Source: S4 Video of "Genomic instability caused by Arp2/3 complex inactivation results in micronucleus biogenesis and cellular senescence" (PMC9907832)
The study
The authors use cultured mouse tail fibroblasts that lack p16Ink4a/Arf and carry a floxed Arpc2 gene with an inducible CreER. Adding 4-OHT deletes Arpc2, a core subunit of the Arp2/3 complex, which nucleates branched actin ("iKO" cells); DMSO-treated cells are the control ("Flox"). They test what losing the complex does to the nucleus and the cell cycle.

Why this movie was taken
It is one of a set of live recordings of Flox and iKO cells; this one is an iKO cell. The single grey channel is H2B-GFP, a tagged histone that reports chromatin; actin, microtubules and the cell outline are not labelled. Widefield fluorescence, 20x objective, 35°C, filmed between 1 and 2 days after 4-OHT was added, while Arp2/3 levels are falling. Images were captured every 12 min; the file has 20 frames, so about 3.8 h if each frame is one capture. One panel, with no clock or scale bar visible in the frames supplied.

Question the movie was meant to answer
How does the chromatin of a cell losing the Arp2/3 complex behave over time, and does it differ from that of a control cell?

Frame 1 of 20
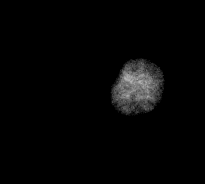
The fibroblast is in interphase: its H2B-GFP-labelled chromatin fills one nucleus as a diffuse, mottled mass, with no separate condensed chromosomes or metaphase plate. H2B is built into nucleosomes, so the signal shows where the DNA lies and how tightly it is packed. The brighter central patches could be denser chromatin or simply a thicker part of the nucleus, since widefield sums light through depth; the dimmer areas may include nucleoli, which hold little histone.

The nucleus is broad and rounded but has a shallow indentation on one flank. In other cells, the lamina and chromatin resist deformation while actin and microtubules push and pull on the envelope, partly through LINC complexes. The dent could reflect such forces, or a shape inherited from the last division; neither the envelope nor the cytoskeleton is labelled here.

Arp2/3 nucleates actin branches from existing filaments, and without Arpc2 the complex fails. This cell is one to two days after 4-OHT, so it probably retains some complex. Because these cells lack p16Ink4a/Arf, a major brake on proliferation is gone and they can keep cycling after the deletion. The movie therefore tests whether chromatin keeps its shape in interphase and, should the cell enter mitosis, whether it condenses and segregates evenly.

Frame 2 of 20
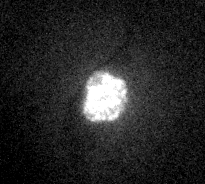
The cell is probably entering mitosis, with its chromatin compacting as in late prophase or early prometaphase. Within one 12-min interval the H2B-GFP mass has shrunk by roughly a fifth in area, become more angular, and gained clumps throughout and a ragged margin where frame 1 was diffuse. In dividing cells, condensin and loss of histone acetylation compact chromatin on this timescale, so the frame 1 nucleus was probably already in late G2.

The brightness jump alone is weak evidence: the empty background has risen too and almost half of the nucleus is saturated, so exposure or display scaling probably changed. The smaller area and the clumping carry the reading; the outline is still nuclear in size, so the chromosomes have not yet been drawn together. Apoptotic condensation is possible, but there are no smooth, separate fragments.

The chromatin has also moved well over half a nuclear width, perhaps as the cell rounds up or migrates, or because the stage shifted. No plate has formed, so nothing yet bears on segregation.

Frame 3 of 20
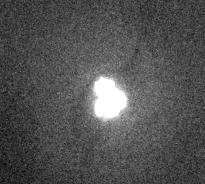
The chromosomes have gathered into a much tighter mass, which fits prometaphase and strengthens the reading of mitotic entry. In 12 min the H2B-GFP area has fallen by roughly another third, even though brighter display would tend to enlarge it, and the nuclear-shaped outline has given way to a lobed one. The envelope has probably broken down, letting spindle microtubules capture kinetochores and pull the chromosomes together, but neither is labelled.

The chromatin does not form a straight plate. It has three blunt lobes, with a notch on one flank and a shallower one opposite. This could be an unfinished bipolar alignment, a tilted plate, or chromosomes drawn toward more than two poles; one frame cannot separate these, and saturation hides the interior. Apoptotic shrinkage also remains possible, though the mass is still in one piece. The brighter surrounding haze is poor evidence for released H2B-GFP, because the whole background rose. No segregation is visible yet.

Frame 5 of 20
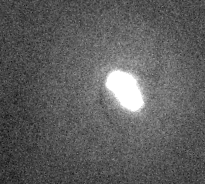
The chromosomes are probably congressing into a single, thick metaphase-like plate. Over about 24 min, the three-lobed H2B-GFP mass became an elongated band, mostly in the first 12 min; its margin then smoothed while its long axis changed little. The area stayed roughly constant, so the chromosomes mainly rearranged rather than compacting further. In other cells, kinetochore motors and balanced microtubule forces gather chromosomes midway between two poles, and the same is probably happening here.

Losing the third lobe weakens the multipolar idea from frame 3 without excluding it. The band is still broad, wider at one end and waisted on one flank, so it could be a tilted plate or an incomplete alignment; saturation also thickens it. The waist has not deepened into a gap, so anaphase is not evident. The chromatin remains in one piece and has stopped shrinking, which argues against apoptosis. This time in mitosis is not yet clearly a delay, and no Arp2/3-dependent defect can be inferred.

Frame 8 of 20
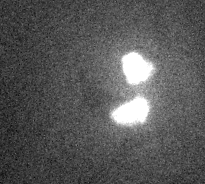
The cell has gone through anaphase and divided its chromatin into two masses, now probably late anaphase or telophase. The H2B-GFP band first lost its waist, became a smoother oval plate and turned by about 20 degrees, probably with the spindle. It then split at right angles to its long axis, still joined by a broad neck, and 12 min later the masses were separate and nearly twice as far apart. In other cells, APC/C activation lets separase cut cohesin, freeing sister chromatids for the spindle to pull apart; that probably happened here.

Two masses of similar area argue strongly against the multipolar and apoptotic alternatives raised earlier. Area cannot show equal DNA content in a saturated image. The neck could have been incomplete separation, blur or lagging chromatin. No distinct bridge or detached fragment remains, though thin ones could be lost in the haze.

Each mass has an angular corner, perhaps trailing chromosome arms or early nuclear shaping; Flox daughters can be angular at this stage too. The tight chromosome mass took about 60 min to become two separate masses, against two or three frames (24–36 min, if also taken every 12 min) in the two Flox clips. That could be a slow alignment with Arp2/3 falling, but single cells cannot establish a delay. Cytokinesis cannot be judged without a cell outline.

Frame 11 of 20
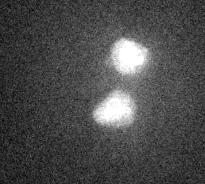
The daughter chromatin is decondensing as two nuclei re-form, so the cell is passing from telophase into early G1. Over about 36 min each H2B-GFP mass grows by at least 15% in area, with almost no change in the first 12 min. Saturation exaggerates the starting outlines, so the true growth is probably larger, though slight defocus may soften the edges. In other cells, Cdk1 inactivation lets chromosomes unpack and the envelope reseal, and import through nuclear pores then swells the nucleus; daughter spreading may also flatten it.

The nuclei have also moved about a quarter farther apart, too slowly for anaphase, so the daughters are probably spreading or migrating. In the Flox clips the daughters part faster, nearly doubling their spacing within two or three frames of separation. Branched actin drives the leading edge in spreading fibroblasts, so its loss could slow this, but that is a guess from a few cells. One nucleus rounds up while its sister keeps a blunt corner, which favours nuclear shaping over the trailing arms considered in frame 8. No bridge or separate micronucleus is resolved and both nuclei expand similarly. A faint shoulder on one flank of the rounder nucleus, on the side toward its sister, is barely above noise and too weak to name.

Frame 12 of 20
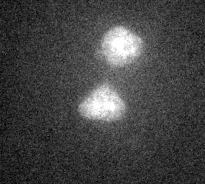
The daughter nuclei are continuing to decondense and take on different shapes as they enter early G1. In 12 min the rounder nucleus has grown by less than a tenth in H2B-GFP area, while its sister has changed shape without gaining area. Both have dimmed enough to show a mottled interior, with a bright core and a fainter rim. Flattening and unpacking of the chromatin would do this, although the background also dimmed slightly, so part of the fall may be display scaling or bleaching. The core could be chromatin still unpacking or simply the thicker middle of the nucleus.

A faint smudge of H2B-GFP now lies against one flank of the rounder nucleus, on the side turned somewhat toward the sister. It could be a small piece of chromatin left outside the main set, a bud of the nucleus, or out-of-focus light.

The less rounded nucleus has become clearly triangular, with one corner pointing toward its sister. Uneven pulling or squeezing by the cytoskeleton as the daughter spreads could shape a still-soft nucleus; a tether to the sister is possible, but no chromatin bridge is resolved. The nuclei are about a tenth farther apart, while their shared displacement may be stage drift. Unevenly shaped daughters also appear in the Flox clips, so one misshapen nucleus cannot establish an Arp2/3 effect.

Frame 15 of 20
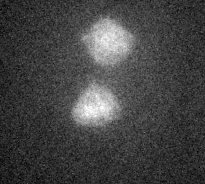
Both daughter nuclei are still expanding in early G1, and the rounder one now carries a small chromatin protrusion. Over about 36 min its H2B-GFP area grows by roughly a third and its bright core fades to an even mottle, while its triangular sister grows less and stays brighter along the side away from it. The total H2B-GFP signal of each nucleus hardly changes and the two totals agree within about 5%. Bleaching therefore explains little of the dimming; decondensation and flattening probably spread the same histone thinner. The daughters seem to have inherited nearly equal DNA, although one mouse chromosome, about a fortieth of the set, would be too small a difference to detect.

The protrusion is a dim knob on one flank, faint at first but distinct for the last two frames, so it is unlikely to be noise. It has grown out of the smudge seen in frame 12 and has shifted round the nucleus, from the side turned toward the sister to squarely on the flank, probably because the nucleus rotated or the body moved over its surface. It could be a nuclear bleb or a micronucleus touching the main nucleus, perhaps built from a lagging chromosome or fragment; widefield cannot separate these. Its cause, including any role for Arp2/3 loss, is not shown.

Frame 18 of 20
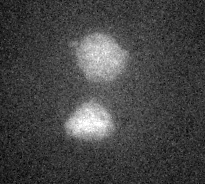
The rounder daughter has probably formed a micronucleus. Its small H2B-GFP knob first touched the flank, then moved outward and now sits as a dim body across a narrow, shallow gap, present in both of the last two frames. This favours a micronucleus over the bleb I had left open in frame 15, though a thin, unresolved stalk remains possible. In HeLa cells under replication stress, micronuclei formed from bridges and from chromatids left between, beside or poleward of the main sets, and nuclear buds could also detach to become micronuclei (PMC2851613), so separation from the nucleus does not identify the source.

The body has kept moving round the nucleus and now points slightly away from the sister, having begun on the side nearer to it. Its present position therefore says little about where it arose, and chromatin left near the midzone remains possible. It carries under 1% of the H2B-GFP signal of the nucleus, less than an average mouse chromosome should, which suggests a fragment or a body partly out of focus.

The main nucleus has grown by only about an eighth, so early G1 expansion is slowing. The triangular sister has become slightly smaller and brighter, with its corner still pointing across, so cytoskeletal shaping or a thicker nucleus may persist. Their spacing ends nearly unchanged, so the shared displacement may be drift. This is one cell; linking the micronucleus to Arp2/3 loss requires its frequency in Flox cells.

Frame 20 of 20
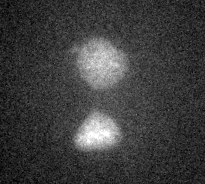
The daughters have settled into early G1, and the small chromatin body persists beside the rounder nucleus. Over these 24 min that nucleus keeps nearly the same size and even H2B-GFP mottle, so its rapid expansion has largely ended. The small body shifts with it, keeping almost the same offset, as a micronucleus in the same cytoplasm or a bleb on a thin stalk would. It is now slightly fainter and the gap less clear, perhaps through defocus, so micronucleus remains the likelier reading but is not proven.

The sister stays compact, triangular and brighter, while its base tilts slightly and it moves a little farther away. The two nuclei still carry nearly equal total H2B-GFP, so the sister is denser or thicker rather than richer in DNA. Cytoskeletal forces as the daughters spread could turn and shape it.

This cell losing Arp2/3 went from visible compaction to separate chromatin masses in 60–72 min, so it could still divide, but probably left some chromatin outside one nucleus. Missegregation or DNA breakage could explain that. Neither of the two Flox clips shows such a body, but they end only 24–36 min after separation (at 12 min per frame), about when this one was first barely discernible, so they do not settle whether Arp2/3 loss makes it more common.

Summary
Dividing fibroblasts compact their DNA, align the chromosomes on a spindle, separate the sisters and repack each set in a nucleus. H2B-GFP follows that chromatin. This cell began with a diffuse interphase nucleus (0 min), probably in late G2. Its chromatin was compacting by 12 min and formed a tight, three-lobed mass at 24 min, probably in prometaphase. By 48 min it was a thick metaphase-like band, which turned by about 20 degrees before splitting across its long axis at about 72 min. Two masses of similar area were separate by 84 min, so visible compaction to separation took 60–72 min.

The daughter chromatin was decondensing by 120 min. One nucleus enlarged, dimmed and rounded up, while its sister became triangular and stayed compact. Beside the rounder nucleus a dim chromatin smudge was barely discernible by 120–132 min, was a clear knob by 156–168 min, appeared separate at 192–204 min and persisted to 228 min. It is probably a micronucleus, but a stalked bleb is possible. Spindle, envelope and cytokinesis were not visible.

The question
The movie answers the question partly. This cell, probably with falling Arp2/3, could still compact its chromatin (frames 2–3), align it approximately (frame 5), separate it into two similar masses (frames 7–8) and decondense it (frames 11–20). Total H2B-GFP in the two nuclei agreed within about 5% from frame 13, so the split was close to even. The division was probably still imperfect: frames 12–20 show a small chromatin body beside one daughter nucleus, best separated in frames 17–18. No lagging chromosome was resolved earlier, so missegregation, breakage and later budding from the nucleus all remain possible.

Two Flox clips give a limited comparison, if they share the same frame interval and scale. They went from a gathered chromosome mass to two separate masses in 24–36 min, against about 60 min here, their daughters then moved apart faster, and no small body is visible beside them. Those clips end 24–36 min after separation, so a faint body could have been missed. Another iKO cell also carries a small body beside a daughter nucleus, and two further iKO cells condense their chromosomes but re-form a single nucleus, so failure to separate is another outcome that this cell escaped. In RPE-1 cells, chemical Arp2/3 inhibition impaired chromosome congression and produced micronuclei (PMC6520610), which fits. These clips are chosen examples, so they give no frequency, and the remaining Arp2/3 was not measured. Saturation also hides detail in mitosis.

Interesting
First, the daughters expand unequally: at 228 min the rounder nucleus covers roughly one and a half times its sister's area but is dimmer. Their nearly equal total signal points to different flattening or decondensation rather than unequal DNA, although a difference of one chromosome would escape notice. I am confident of the difference and fairly confident of the equal DNA. Confocal z-stacks would measure volume and thickness.

Second, the triangular nucleus keeps a corner pointing toward its sister from 132 to 228 min. Cytoskeletal forces, perhaps near an intercellular bridge, or a very thin chromatin tether could hold it. The shape is clear; the mechanism is a guess. Label tubulin, actin and the lamina, stain for ultrafine bridges, and cut the bridge with a laser.

Third, the small body carries under 1% of the signal of the nucleus it accompanies, less than an average mouse chromosome should, and it moved some 50 degrees round that nucleus, from the side nearer the sister to one turned slightly away. It could be a fragment, a bud or a chromosome partly out of focus, and its final position does not show where it arose. Confidence is low. Confocal imaging of mitosis with centromere and lamin markers, then γH2AX staining, would distinguish whole chromosomes, broken fragments and blebs.

